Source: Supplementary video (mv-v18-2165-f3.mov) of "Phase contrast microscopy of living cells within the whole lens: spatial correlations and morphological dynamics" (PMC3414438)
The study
The authors keep whole lenses from female Wistar rats in organ culture and image living cells at their surface with an inverted phase contrast microscope. They use a larger condenser annulus (Ph0) with a 20× or 40× objective, because the lens itself converges the light.

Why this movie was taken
It belongs to the part of the study on division of lens epithelial cells, which cover the anterior surface. For these experiments, lenses were incubated with insulin-like growth factor-I (IGF-I, 20 ng/ml, 15 h), added to induce mitosis. It is a single grey-scale phase contrast view; the paper describes no stain or fluorescent marker for it. The lens surface is curved, so only a small area is in focus. The file has no caption, printed clock or scale bar; the objective, frame interval, total duration and exact start relative to IGF-I addition are not stated. Many frames are repeats (about 111 distinct of 490).

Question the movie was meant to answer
Can division of epithelial cells be followed without label in the intact lens, and what, if anything, can be seen of individual cells over time?

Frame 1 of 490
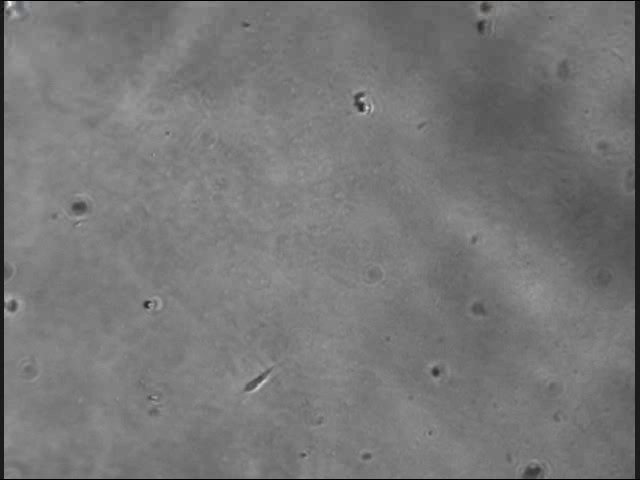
The rat lens is covered at the front by a single layer of epithelial cells, lying beneath the elastic capsule with their apical faces against the fibre cells. This sheet maintains ion and water balance and supplies new fibres: in the normal lens, divisions are concentrated in a germinative zone near the equator, from which daughters move back, elongate and differentiate, while central cells seldom divide. IGF-I normally reaches the epithelium from the ocular fluids and acts through its receptor tyrosine kinase, with PI3K/Akt and ERK signalling favouring entry into the cell cycle. Here it was added to push cells into mitosis, to test whether division can be followed unstained in an intact lens.

At this moment the epithelium appears quiet and almost transparent. Its thin, closely packed cells barely shift the phase of light, so only a faint granular texture shows, without traceable borders, and no cell can be identified as dividing. A spindle-shaped body with tapered ends is probably an elongated cell, perhaps one lying on the capsule rather than within the sheet. The scattered dark, haloed round bodies could be rounded or dying cells, or debris on the capsule; one still frame cannot show which, so roundness alone is not evidence of mitosis.

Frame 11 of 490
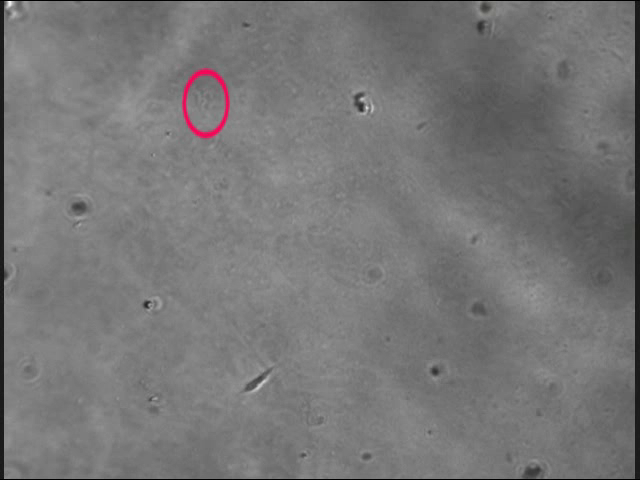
The epithelium stays in place without a resolvable division, but the authors' oval now singles out one patch of it, presumably a cell they identified as entering or going through mitosis. Inside the oval, small light and dark granules are slightly clearer than in the surrounding sheet, though cell and nuclear borders remain untraceable. A cell preparing to divide condenses its chromatin, breaks down its nuclear envelope and rounds up; denser chromosomes and a thicker cell would delay light more and strengthen phase contrast. That could explain the granules, but ordinary organelles or a slight focus change could too, and there is no visible metaphase plate or cleavage furrow.

The spindle-shaped cell keeps its form and position, so it shows no clear migration. One dark round body near the edge of the view has gone and another shifts back and forth, which suggests that at least these two are loosely attached cells or debris rather than epithelial cells anchored in the sheet.

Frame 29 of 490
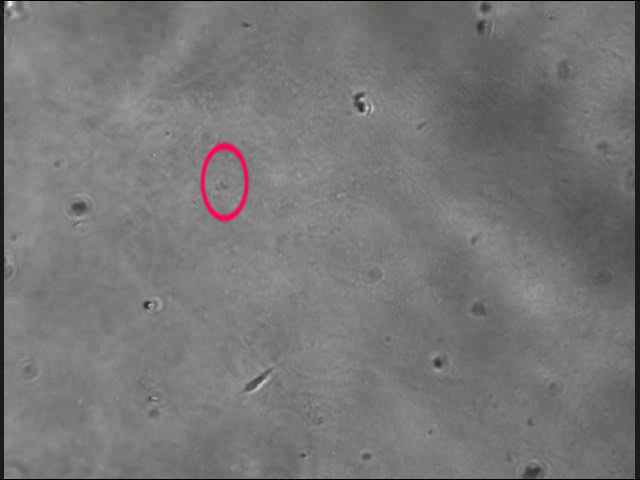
The epithelium now offers a second candidate for mitosis, a short distance from the first: the authors have moved their oval to a different patch, so this is not one cell migrating. The small dark cluster there was already present while the first patch was marked and is now slightly more distinct, so it did not arise abruptly. It could be condensing chromosomes in a cell approaching mitosis, but organelles would look similar at this contrast, and neither a metaphase plate nor two separating chromosome masses can be resolved. At the first patch the granules keep their contrast and look like short, curled threads, without a furrow or daughter pair. Chromatin condensing in prophase would look like this, so a cell still heading into division fits better than one that has finished.

If both are entering mitosis, single cells are probably doing so at separate places, as expected when IGF-I acts on cells at different cell-cycle stages. The spindle-shaped cell remains in place, while a nearby dark round body drifts slightly, again suggesting loose attachment.

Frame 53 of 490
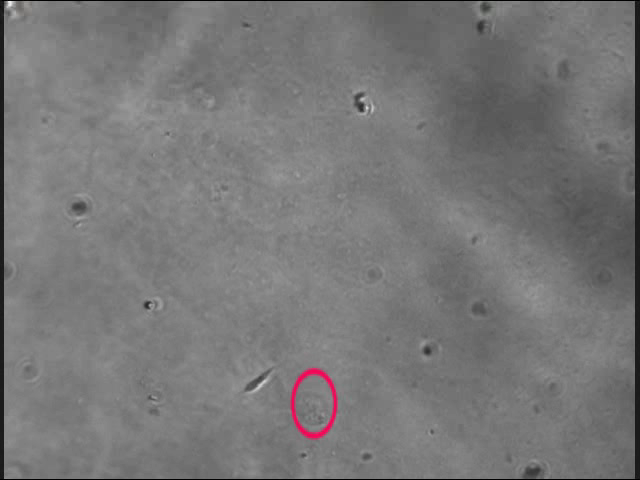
The first-marked cell now changes clearly, although the authors' oval has moved on: its curled threads brighten and gather into pale clumps within a clearer, rounded zone. Once the nuclear envelope breaks down, spindle microtubules capture condensed chromosomes and draw them together, which would turn a thread-filled nucleus into a few dense clumps. Organelles crowding together remain possible.

The epithelium also offers a third candidate, beside the spindle-shaped cell, where granules were already present before the oval arrived. They first lay in a short, irregular row, then loosened, and now form a broader, roughly round cluster, as in a cell starting to round up. Fragmentation of a dying cell could look similar, and no chromosome plate or furrow decides between them. At the second patch, the dark cluster spreads into several distinct grains without fading. Three sites changing at different rates fit scattered, unsynchronised entry into mitosis, although without an untreated lens this movie cannot show that IGF-I caused it.

The spindle-shaped cell holds its place, while the nearby dark round body drifts further and then almost stops.

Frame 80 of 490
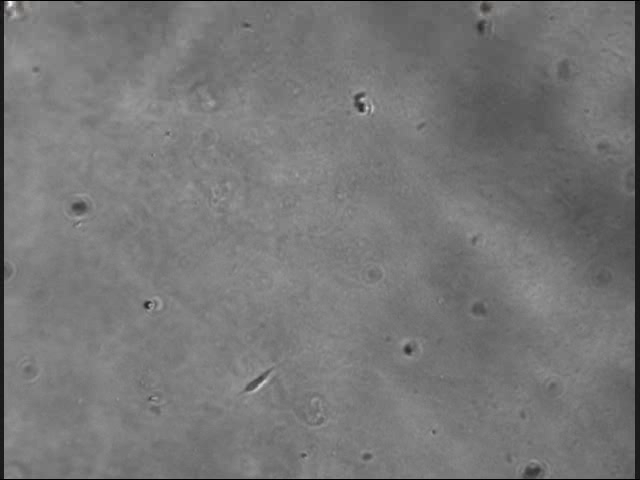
The third candidate, beside the spindle-shaped cell, now looks like a cell rounding up. Its loose granules gather around a paler, elongated centre, and a faint curved outline appears around them. In other animal cells entering mitosis, Ect2 activates RhoA, and the cortex stiffens and rounds (PMC3763371), so a flat epithelial cell would thicken and delay light more at its edge. The pale centre may be gathering chromosomes or a spindle region cleared of organelles. Its paleness does not rule out chromosomes, because height relative to focus and the lens's own optics can reverse phase contrast. There is no furrow or pair of daughters. A dying cell is still possible, although this one has not visibly shrunk or broken up.

The first-marked cell may be further along: its pale clumps draw into a slanted band with one end brightest, beside a darker rim. Chromosomes collecting towards a plate could do this. At the second patch, the dark grains become a wider, paler group, perhaps an earlier step in the same process.

The spindle-shaped cell stays put, while the dark round body keeps drifting.

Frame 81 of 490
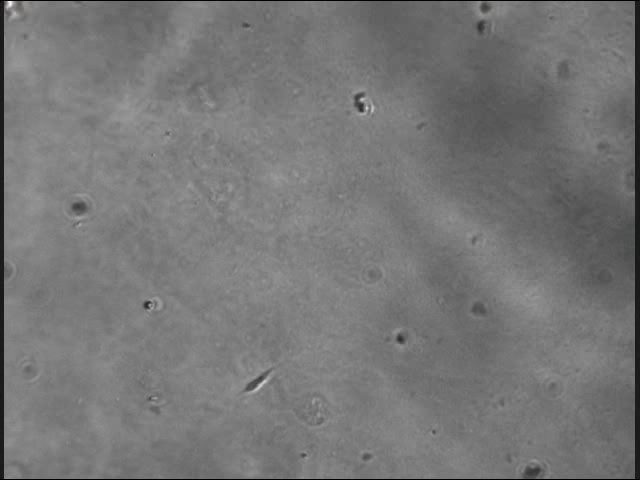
The first-marked cell continues to draw its pale material together: the slanted band is now a narrower, uneven streak across a clearer zone. Chromosomes collecting at the spindle equator would narrow in this way, although one step cannot show whether the arrangement will last.

The third candidate, beside the spindle-shaped cell, keeps its place and roughly its size, but its pale, elongated centre breaks up into small light and dark grains inside its outline. If the pale centre is made of chromosomes, they are probably still jostling on a forming spindle rather than lined up; organelles moving back through the cytoplasm could look similar. Anchored bodies nearby stay equally sharp, so a general loss of focus is unlikely. The cell has not visibly split, furrowed or shrunk, so neither completed division nor death is shown.

The second patch keeps its ring of grains with little change. The spindle-shaped cell remains anchored, while the dark round body moves again, as loosely attached material would.

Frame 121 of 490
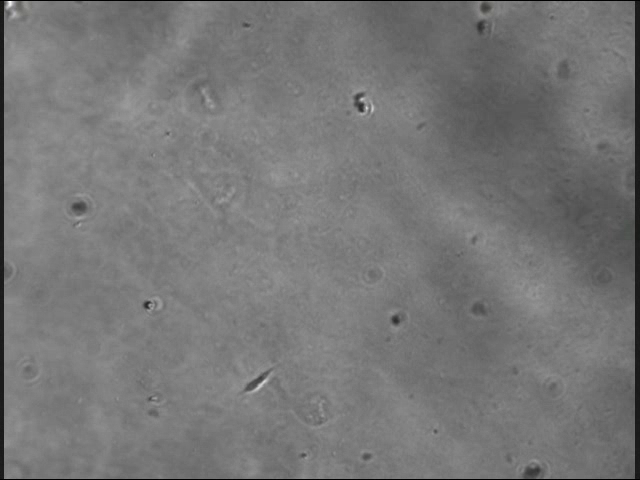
The first cell the authors marked, farthest from the spindle-shaped cell, now shows the most mitosis-like form so far: its slanted streak thickens into a compact, pale bar within a clearer zone bounded by a faint, rounding outline, and this arrangement persists. Chromosomes aligned on a spindle that excludes most organelles would look like this. The bar was assembled step by step from threads and clumps in the same place, which fits chromosomes congressing to a metaphase plate better than a chance group of organelles.

The third candidate regains a pale, elongated centre, and the second-marked cell, lying between the other two, gathers its grains into a short, curved, pale streak inside a tapering outline. Both could be chromosomes collecting before full alignment. Anchored bodies around them do not sharpen, so real reorganisation is more likely than a focus change. If the first cell's bar is a plate, the cell may be held at metaphase while the spindle checkpoint awaits full chromosome attachment. None shows separating chromosomes or a furrow.

The spindle-shaped cell stays anchored, and the loose round body keeps wandering.

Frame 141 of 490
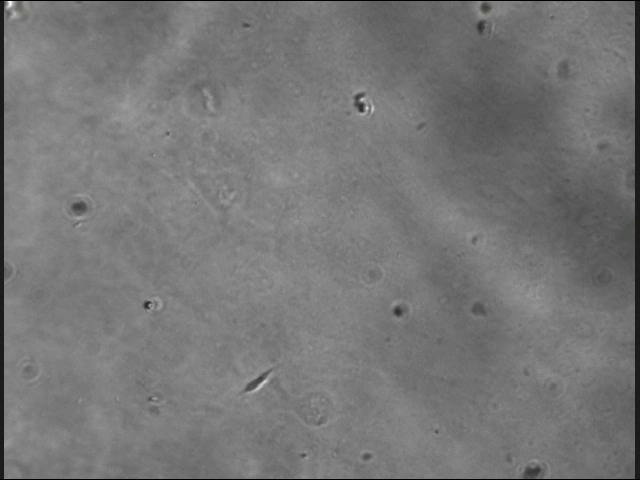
The cell with the clearest bar stays in its metaphase-like arrangement: the bar lies within its clearer zone, only slightly more knobbly, and has not split. A chromosome plate held at the spindle equator until every kinetochore is attached would persist like this, although with no stated frame interval I cannot judge whether the hold is unusually long.

The third candidate, beside the spindle-shaped cell, diverges from it. Its pale, elongated centre breaks up into a rounder ring of grains, while its outline and overall size are largely kept. A plate turning from edge-on towards face-on would look like this, and metaphase spindles do rotate in other epithelia; chromosomes losing alignment or organelles moving inward could look similar. The intermediate cell's streak also becomes a more compact, irregular cluster. Because the first bar persists, a uniform focus change explains these differences less well, but the curved lens allows local ones. No cell shows separating chromosomes or a furrow.

The loose round body makes another short drift, then nearly stops.

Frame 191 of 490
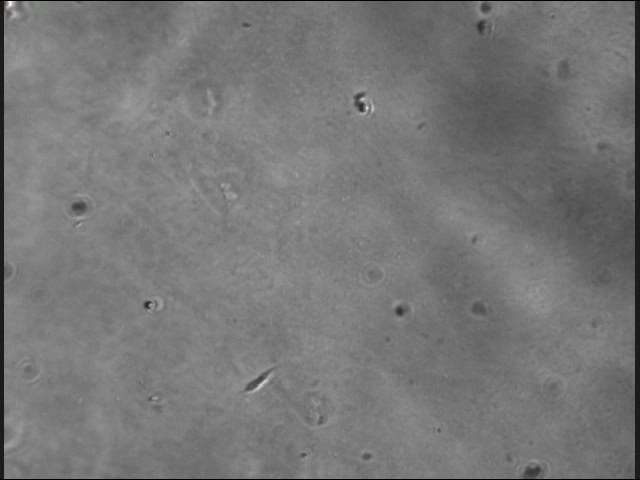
The cell with the clearest bar still looks held at metaphase. Its pale bar stays single inside the clearer zone, becoming straighter and tilting slightly, as a chromosome plate would if the spindle rocked while the checkpoint remained unsatisfied. The bar has not split.

The intermediate cell now joins it as a better candidate: its irregular cluster condenses into a brighter, compact mass, briefly curved, within a more visible outline. Chromosomes congressing towards a plate could do this, as could a plate turning relative to the view.

The third candidate, beside the spindle-shaped cell, loses its even ring of grains; a pale, elongated centre partly returns, with darker grains gathered to one side. This reversal fits a tilting plate better than steady progress to anaphase, but moving organelles or local focus could also explain it. It keeps its outline without shrinking or fragmenting, which weakens the case for death. No cell shows separating chromosomes or a furrow.

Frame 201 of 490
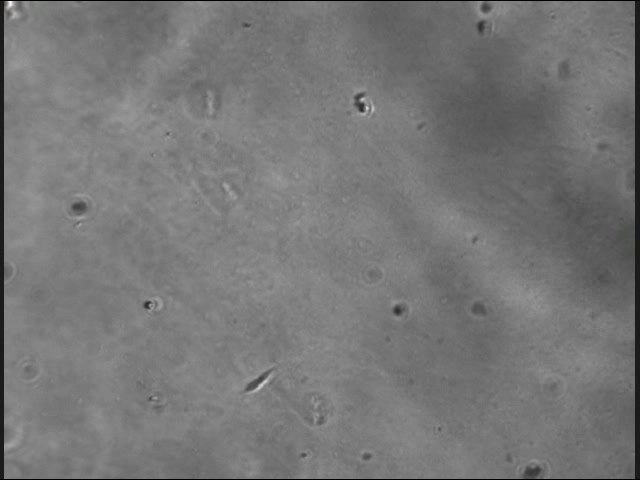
The intermediate cell now looks as though its chromosomes have lined up at metaphase: its compact, irregular mass becomes a short, slanted bar. Kinetochore microtubules and chromosome-borne motors draw chromosomes to the spindle equator, which would turn a loose mass into a plate. A plate turning edge-on would look the same, and the change comes in a single step, so I cannot separate the two.

The cell with the clearest bar keeps it single, now straighter and more evenly defined between darker flanks, so it still appears held before anaphase. The third candidate, beside the spindle-shaped cell, regains more of its pale, elongated centre but stays grainy, as a rocking or incompletely aligned plate might. Anchored bodies in the field keep the same sharpness, so these differences are probably within the cells. No chromosomes separate and no furrow forms.

The spindle-shaped cell stays anchored, and the once-wandering round body now only jiggles about one spot, as if it has become tethered to the surface.

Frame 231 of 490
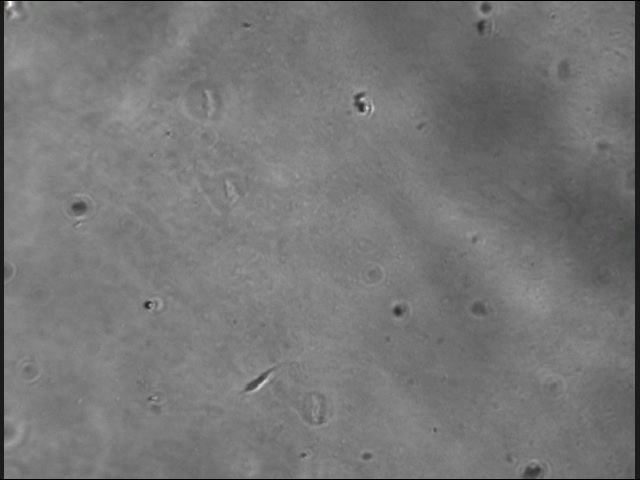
All three candidate cells now look like cells at metaphase seen side-on, and none has begun separating its chromosomes. The third candidate, beside the spindle-shaped cell, changes most: it stays grainy for most of the interval, then shows a straight, pale bar between darker flanks inside an outline it has kept throughout. Late chromosome alignment or a tilting plate returning to edge-on could each do this. The retained outline and recovered order make death by fragmentation less likely.

The intermediate cell's bar swings more upright and broadens slightly, as a turning spindle would allow, while the first cell's bar stays single but becomes more knobbly. If these are plates, their edge-on view means the spindles lie in the plane of the sheet, an orientation that in other epithelia keeps both daughters in the monolayer. The three bars are roughly parallel, but three cells cannot establish a shared tissue axis. No furrow forms.

Beside the tip of the spindle-shaped cell, a faint, round patch of fine dark grains becomes distinct. It resembles the earlier dark grains of the second and third cells, so it may be a fourth nucleus starting to condense its chromatin.

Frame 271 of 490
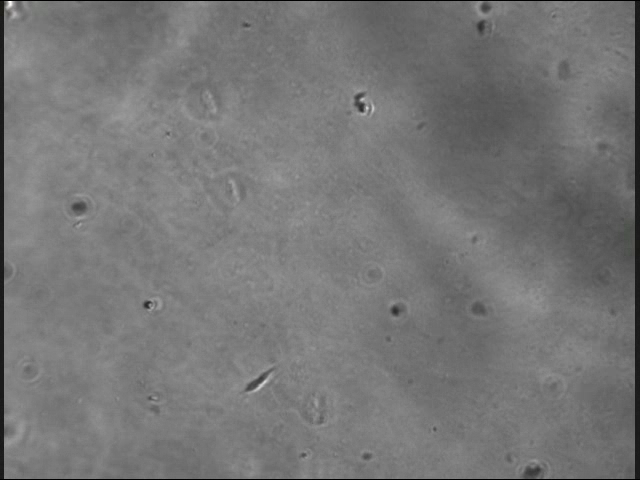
The two cells farthest from the spindle-shaped cell still look held at metaphase, with their plates rocking in place. The first cell's bar swings upright, stays so for much of the interval, then tilts back and ends as a looser, beaded, slightly double band of about the same length. The intermediate cell's bar leans and becomes stubby before ending narrower and more upright. Spindle angles also vary widely during metaphase in the fly wing epithelium (PMC4958339); astral microtubules pulled by cortical dynein can swing a spindle and probably do so here. The first cell's double band could be a plate turning slightly from edge-on or the first loosening of sister chromatids, but no gap has opened, so I would not yet call it anaphase.

The third candidate, beside the spindle-shaped cell, loses the straightness of its bar and becomes a more broken column of grains, then narrows again, with its outline kept. A rocking or incompletely aligned plate fits this, since the column holds its axis and contrast. The fine-grained patch at the tip of the spindle-shaped cell persists.

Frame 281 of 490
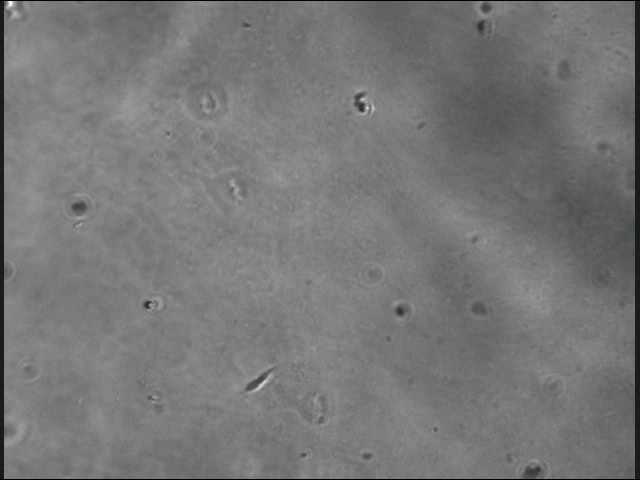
The first cell, the one farthest from the spindle-shaped cell, probably begins anaphase. Between one distinct frame and the next, its loosened bar opens into two short, facing curves with a dark gap between them, less than half a plate length apart, while the cell's outline becomes rounder and clearer. Once the last kinetochores attach, the checkpoint releases APC/C, separase cuts cohesin and sister chromatids come apart along the whole plate together, which would open a gap this abruptly. A plate tipping away from edge-on could also look like a loop, so the reading depends on the two halves continuing to part.

The intermediate cell's bar becomes kinked and knobbly in the same step, as a twisting plate or one with chromosomes out of line might, while the third candidate shows a clearer pale column beside a darker flank. Their different changes, and the unchanged sharpness of anchored bodies, argue against defocus. None has furrowed.

The spindle-shaped cell stays anchored, and the tethered round body only jiggles in place.

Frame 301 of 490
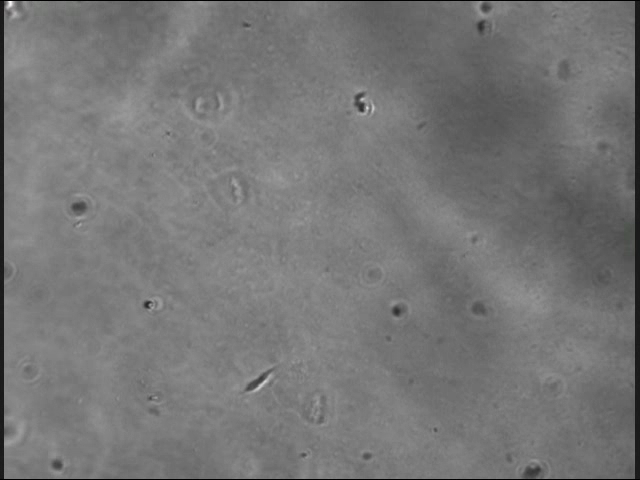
The first cell, farthest from the spindle-shaped cell, is now convincingly in anaphase. Its two facing curves move steadily apart, doubling their spacing to most of a plate length, and resolve into roughly parallel bars, while the cell's outline broadens along the same axis. Shortening kinetochore fibres and an elongating spindle would pull the sister chromatids apart in this way, and continuing separation rules against a plate that merely tilts. Each bar is much shorter than the plate was, as expected when chromosome arms trail and the masses compact towards the poles. The masses part within the plane of the sheet, which would place both daughters in the epithelium, but no furrow is visible yet.

The intermediate cell's kinked bar becomes straighter and stays single, so it still looks held at metaphase. The third candidate keeps a pale, grainy bar between darker flanks, consistent with metaphase. That only one cell separates fits unsynchronised division.

The grainy patch at the tip of the spindle-shaped cell grows clearer, with pale as well as dark grains, as a nucleus condensing its chromatin might.

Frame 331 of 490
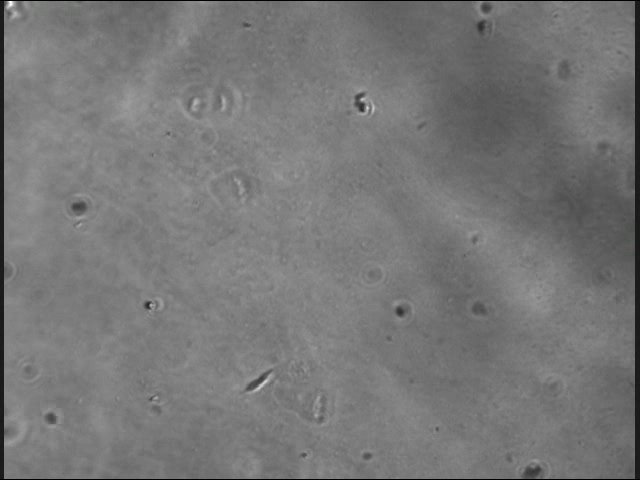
The first cell, farthest from the spindle-shaped cell, now appears to pass from anaphase into cytokinesis. Its two chromosome masses move further apart, to slightly more than one original plate length, and compact; a thin, pale boundary appears midway between them, and the single broad outline becomes two rounded lobes. In dividing animal cells, the spindle midzone activates RhoA at the equator, where an actomyosin ring pulls the membrane inward between the separated chromosomes; that probably makes this boundary. The lobes lie side by side, consistent with both daughters staying in the sheet, but I cannot see whether they have fully parted or re-formed nuclei.

The intermediate cell keeps one slender, slightly tilted bar inside an angular outline, and the third keeps one bar near one side of its outline, so both still look held at metaphase. The first cell's progress while these two wait strengthens the case for genuine, unsynchronised division.

At the tip of the spindle-shaped cell, the grainy patch becomes a distinct, round cluster. A fourth nucleus in prophase, its chromatin condensing before the envelope breaks down, would look like this, although granular organelles remain possible.

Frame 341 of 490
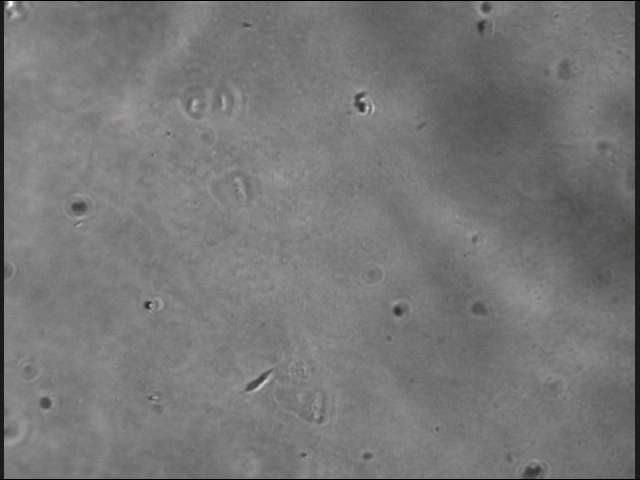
The first cell, farthest from the spindle-shaped cell, holds its late-division form: two chromosome masses still sit in adjoining lobes at almost the same spacing, with the pale boundary between them a little clearer. In other animal cells, poleward movement ends before the ring has finished closing, and the daughters then stay joined by a midbody while nuclear envelopes re-form. This cell may be at that stage, but neither a bridge nor new nuclei can be resolved, and this is essentially a single step.

The intermediate cell keeps one bar, now grainier, while the third cell's bar becomes broader and grainier without splitting. Rocking plates, still held before anaphase, could explain both. Widening alone is not separation, since the third cell has loosened and recovered before.

The round cluster at the tip of the spindle-shaped cell sharpens into a compact ring of light and dark grains, which strengthens the case for a nucleus with condensing chromatin. One dark round body drifts along the edge of the view, unattached to the sheet, while the one near the centre stays tethered.

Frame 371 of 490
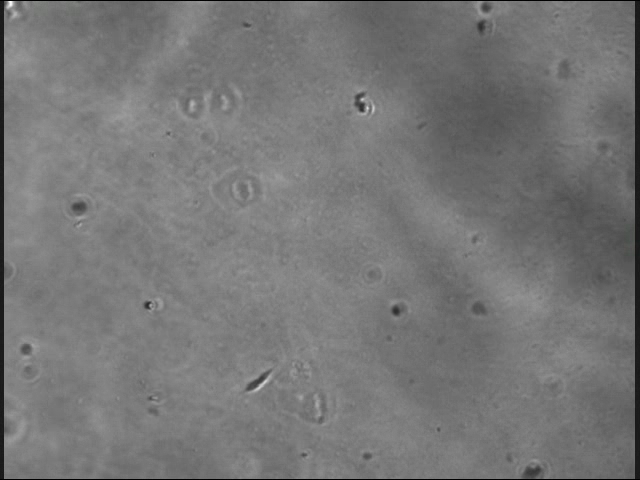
The intermediate cell now appears to enter anaphase, the second cell to do so. Its bar stays single for about half the interval, then abruptly loosens and resolves into two short, parallel bars with a gap between them, inside a clearer, rounder outline. The first cell passed through the same sequence, so a plate merely tilting is unlikely. Cohesin cleavage happens almost together on all chromosomes in other cells, which would explain a sudden split after a long, rocking hold. No furrow is visible yet.

The first cell now looks like two adjoining daughters, and a small bright spot gathers on the boundary between them, where a midbody would lie. The third cell regains a narrower, single bar, still before anaphase; a small pale body brightens beside its plate, perhaps a vesicle or bleb.

At the tip of the spindle-shaped cell, the round, grainy cluster breaks into coarser clumps. In a fourth cell, chromosomes released by breakdown of the nuclear envelope would look like this. The cells thus divide in succession, each apparently on its own timing.

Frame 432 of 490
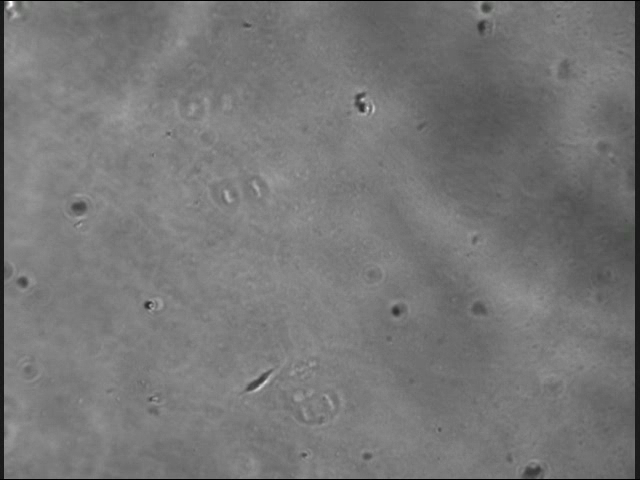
The third cell, beside the spindle-shaped cell, now appears to enter anaphase. Its single bar loosens partway through the interval into a box-like figure, then opens into two bars that move apart to about one plate length inside a rounder outline. Its earlier loose, grainy phases were therefore probably a rocking or incompletely aligned plate. The pale body beside it enlarges and gains a small companion without joining the poleward movement, which favours vesicles or blebs over a stray chromosome.

The intermediate cell passes from anaphase into cytokinesis: its masses double their spacing and now lie in two adjoining lobes, probably pinched apart by the actomyosin ring. In the first cell, the spot on the daughters' boundary brightens and then fades, as a midbody might, while the masses become broader and paler and the outlines fade. Chromatin decondensing in daughters that flatten back into the sheet would do this.

The fourth cell, at the tip of the spindle-shaped cell, makes its clearest advance: its coarse clumps form a loose ring, then draw into a slanted, irregular streak. Chromosomes congressing towards a plate would do this.

